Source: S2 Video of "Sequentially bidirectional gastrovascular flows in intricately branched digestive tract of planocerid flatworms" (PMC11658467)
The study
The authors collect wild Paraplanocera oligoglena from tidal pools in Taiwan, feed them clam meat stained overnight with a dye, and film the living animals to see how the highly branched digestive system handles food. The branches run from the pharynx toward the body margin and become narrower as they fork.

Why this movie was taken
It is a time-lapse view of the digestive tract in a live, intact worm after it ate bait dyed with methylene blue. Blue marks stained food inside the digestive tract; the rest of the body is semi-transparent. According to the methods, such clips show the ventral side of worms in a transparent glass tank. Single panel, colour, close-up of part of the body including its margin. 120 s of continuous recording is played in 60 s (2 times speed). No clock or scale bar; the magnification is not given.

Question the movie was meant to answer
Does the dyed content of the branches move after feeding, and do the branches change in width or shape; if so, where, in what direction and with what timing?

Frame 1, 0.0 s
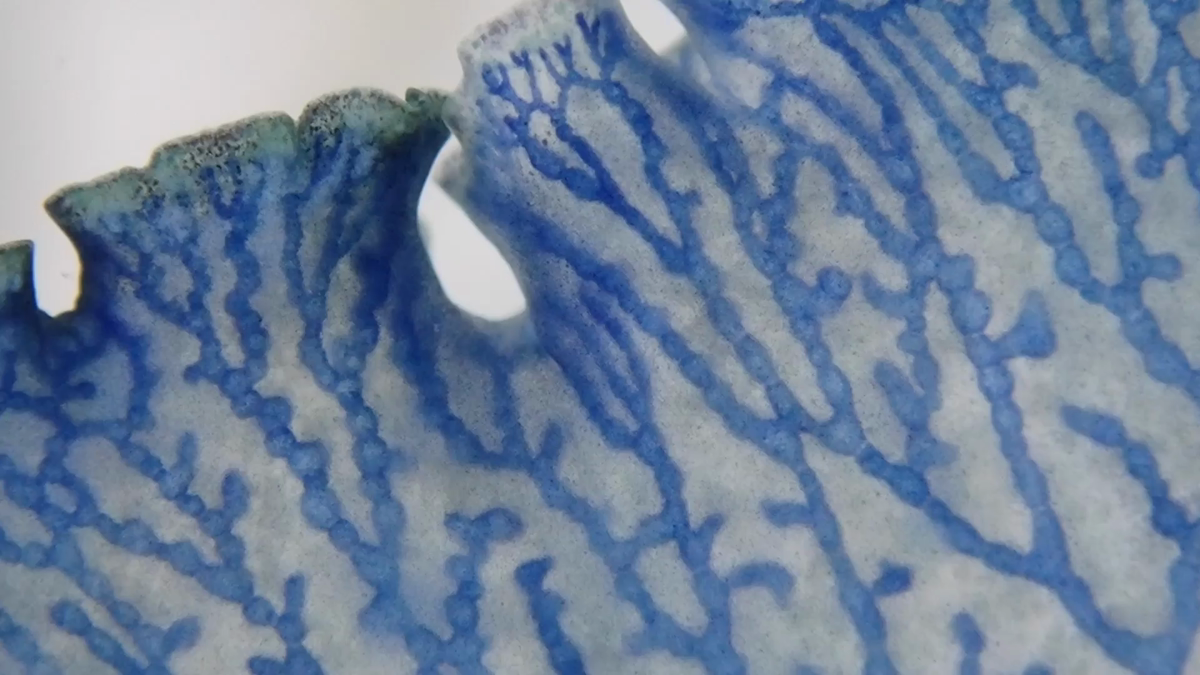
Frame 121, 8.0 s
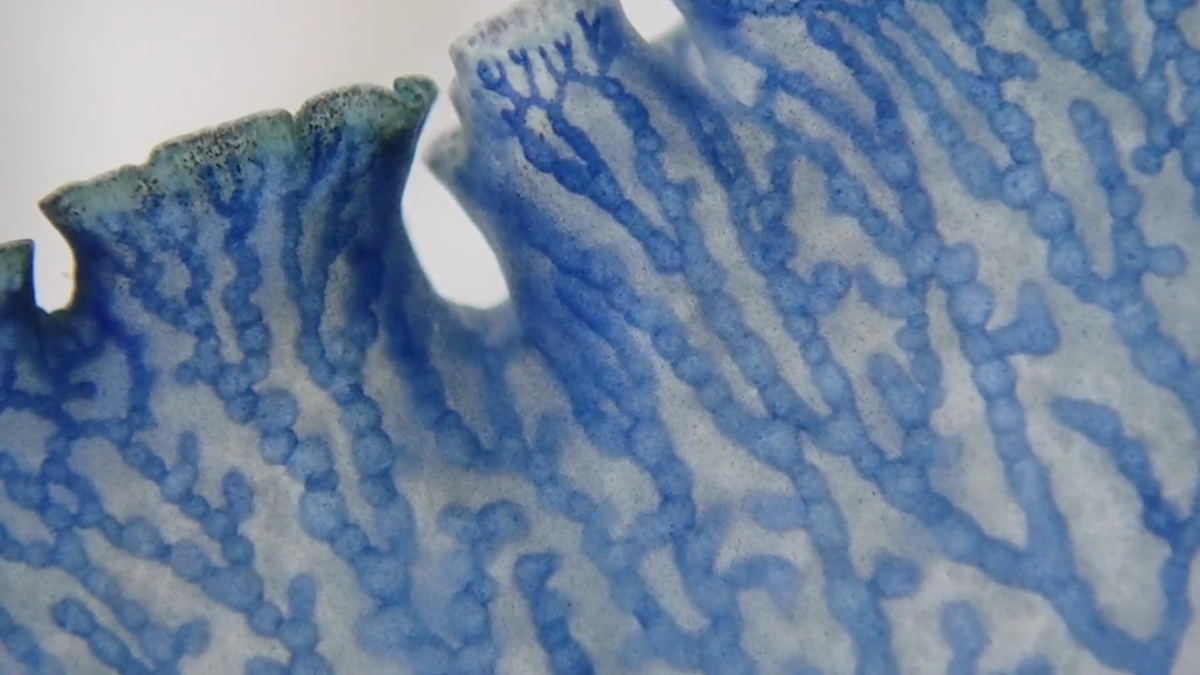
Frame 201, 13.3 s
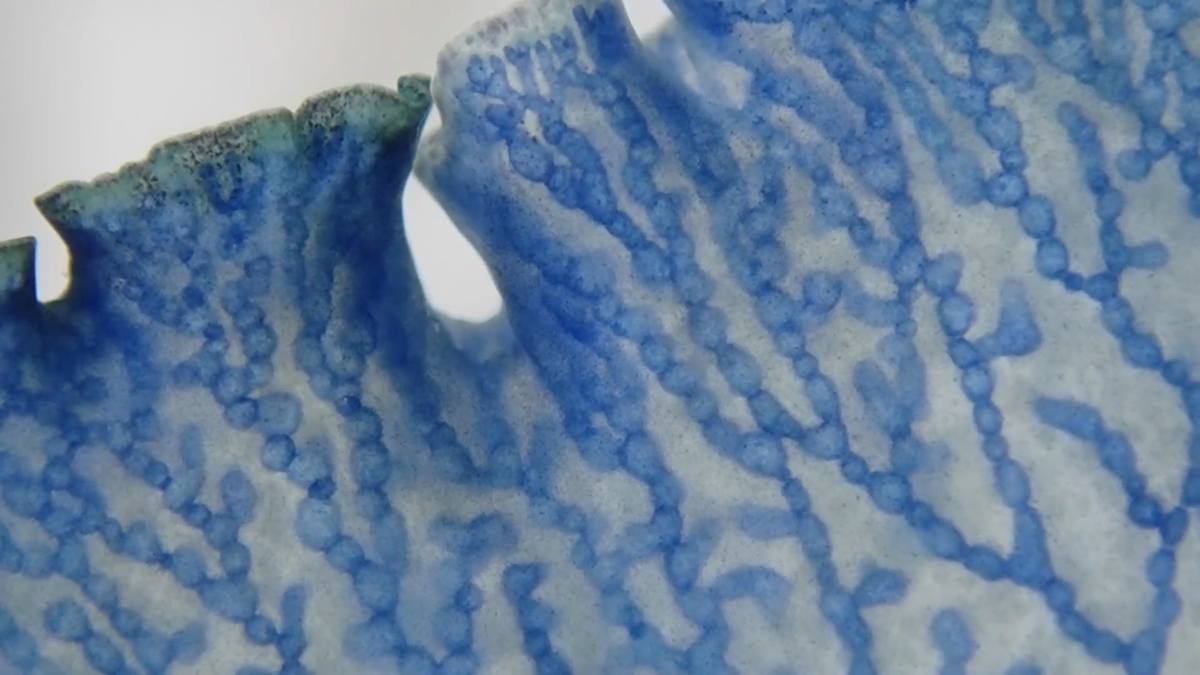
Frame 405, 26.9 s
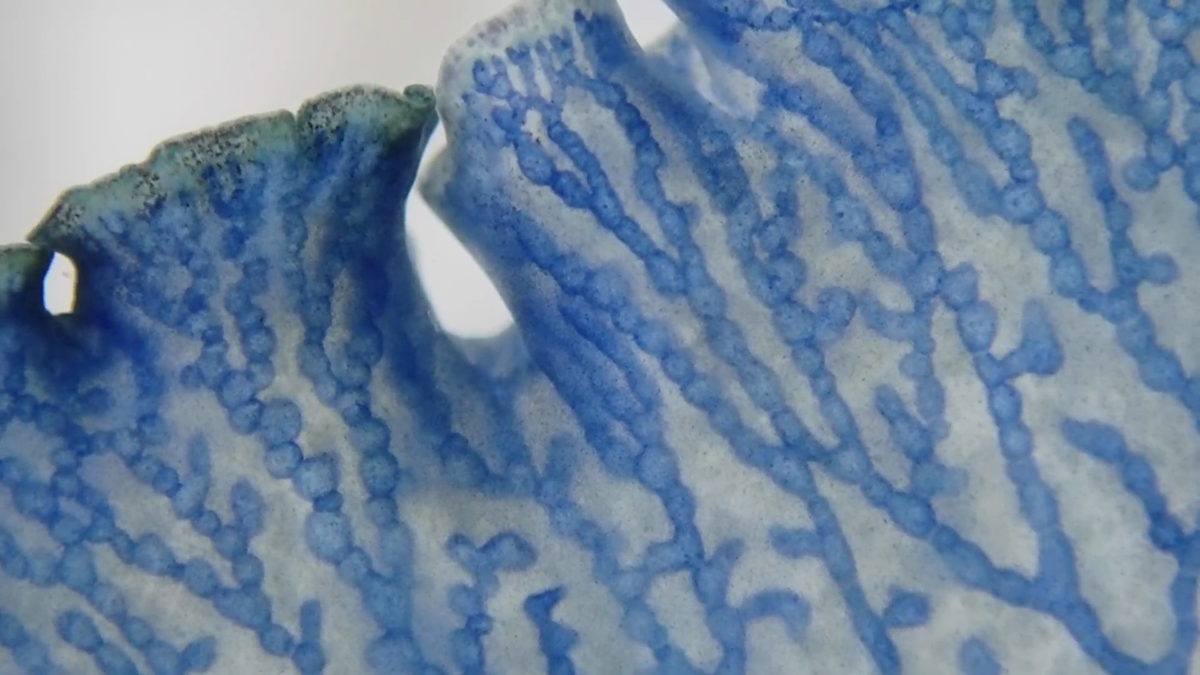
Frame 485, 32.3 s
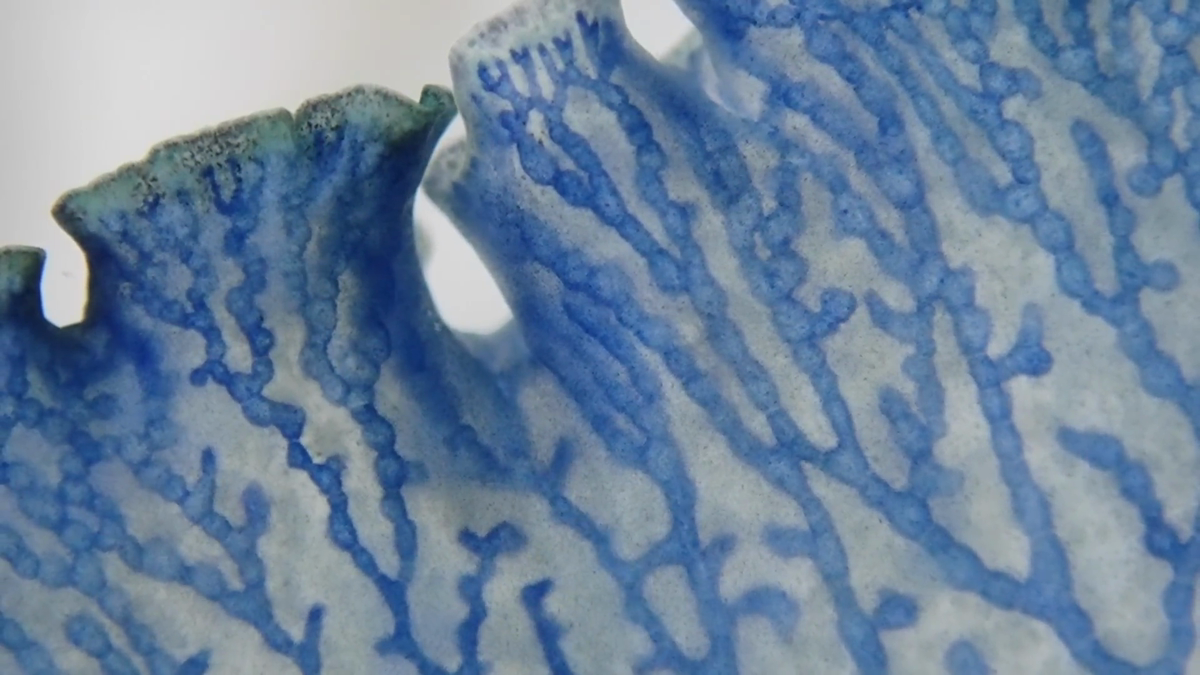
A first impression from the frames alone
The same gut tubes carry width waves in opposite directions at different times. Seen in frames: dilation and then constriction spread from deep to marginal stretches at about 1-11 s and again at about 90-99 s. In between, constrictions run from marginal to deep stretches at about 28-38 s and 53-61 s, in many of the same tubes. Established: polyclads have a blind gut and no blood vessels, so one set of tubes must both deliver food and return residues. Inference: muscle-driven peristalsis can reverse, making the gut a two-way pump rather than a passively filled tree. Flow itself is not seen, because no particle can be followed.

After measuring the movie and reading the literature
Flatworm gut waves reverse direction, as authors reported
In one flatworm's branched gut, squeezing waves pass along some of the same tubes first toward the body edge and later back toward the centre, which is the main result the authors published.

Two tests are missing: no particle could be followed to show that contents move, and nothing was done to block muscle or nerve. What can be judged is how tube width changes along each tube.

A polyclad has a branched blind gut, so food and residues must share the same tubes. The first reader saw width waves travel in opposite directions at different times. I tracked five tubes through the deforming body and plotted width against time. Reversal within one tube is clear in 3 of 5. One branch of the long trunk carries fronts outward at 4-13 s, inward at 28-39 s and 54-63 s, and outward at 88-101 s. The other branch runs inward at 54-63 s and outward at 88-101 s. A tube at the left runs outward near 33 s and inward near 79 s. Twenty quiet windows gave no coherence above 0.39, though three had slopes apparently different from zero, so weak fits were set aside. That removes the first event in three tubes and leaves two tubes without proven reversal. The trunk was narrow after inward waves and wide after outward ones.

The reader's picture of clean alternation fails in two of four events. At 28-39 s one trunk branch constricts first at mid-length, inward below and outward above, while the left tube runs outward. At 54-63 s the tube under the pigmented fold, which looked simultaneous over its whole length, also splits from its middle. Such splits were resolved in only 2 of 16 tube-events, and one split point was chosen after seeing the data. A wave spreading through the network would explain them, but the junction that matters is outside the frame.

Streaks in the kymographs move outward early and inward later, but I could not confirm particles in the stills. The paper's other movie shows both directions, though not in the same stretch of tube.

The main finding is the paper's own: its title announces it, Fig 5 shows both directions in one track, Fig 6 plots the change, and the text credits radial muscles, shown in Fig 9. A reviewer doubted that peristalsis was proven; travelling fronts here, roughly 80-250 px per s in the fits that passed whole-tube, support the authors on that point. The nearest other paper I opened, on hydroid stolons, concerns a cnidarian. What remains new is small: tubes in one field need not share a direction during one event. Repeated wide-field recordings with beads would test it.

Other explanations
1. Waves spread through a branching, looped network, and local direction depends on where each wave enters. Compatible with the main explanation; about 45% as a contributor. For: mid-trunk splits in 2 of 16 tube-events (T2 in B, T4 in C); T5 runs outward at 32-34 s after T4 constricts at about 30-31 s; activation map. Against: 14 of 16 tube-events do not show a resolved split; T1 and T2 have one direction along their length in C; the T4-T5 junction is out of frame; T2's split point was chosen after seeing the data.
2. Passive filling by pressure from elsewhere, about 15% as the sole cause. For: dilation precedes constriction in D; a reviewer raised hydraulic coupling. Against: narrow constrictions travelling inward from marginal stretches.
3. Focus, exposure, drift or body contraction, about 3%. For: disturbances near 9.5, 35 and 70 s. Against: tube-specific slopes of opposite sign after registration.
4. Standing changes only, under 5%. T4 in B fits this by width; T1, T2 and T5 do not.

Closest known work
PMC11658467 (the source, opened): nearest. Same movie, same claim of sequential reversal and of muscle. Left as new: front slopes, and mixed directions within one event.
PMC4659590 (opened in passages): lumen oscillations in Podocoryna hydroid stolons, shown by kymograph and stopped by blebbistatin; a cnidarian, and direction was not the question in the passages read.
Seen only as search results, not opened: PMC4567339 (nutrient distribution in Podocoryna); PMC8821699 (zebrafish larval gut calcium waves descending and ascending from one site, a likeness to the split origin in an unbranched gut); PMC11903454 (several origins of peristaltic waves in chick gut).
Newman and Cannon 2003, valves that fill or clear polyclad gut, known only through the source.

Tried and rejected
Phase correlation as the sole registration: regional drifts differ, so dense flow was used. Peak-time slopes were noisy in A and B. Pairwise lags for A and some D pairs were inconsistent and not used. An interval excluding zero was not enough alone: 3 of 20 quiet windows did so. My first reading of T4 in C as simultaneous was replaced after testing halves. Streaks as particles in the lumen: not confirmed. S1 Video was analysed at coarse resolution only. Five searches found no other polyclad gut-motility study in the results seen.

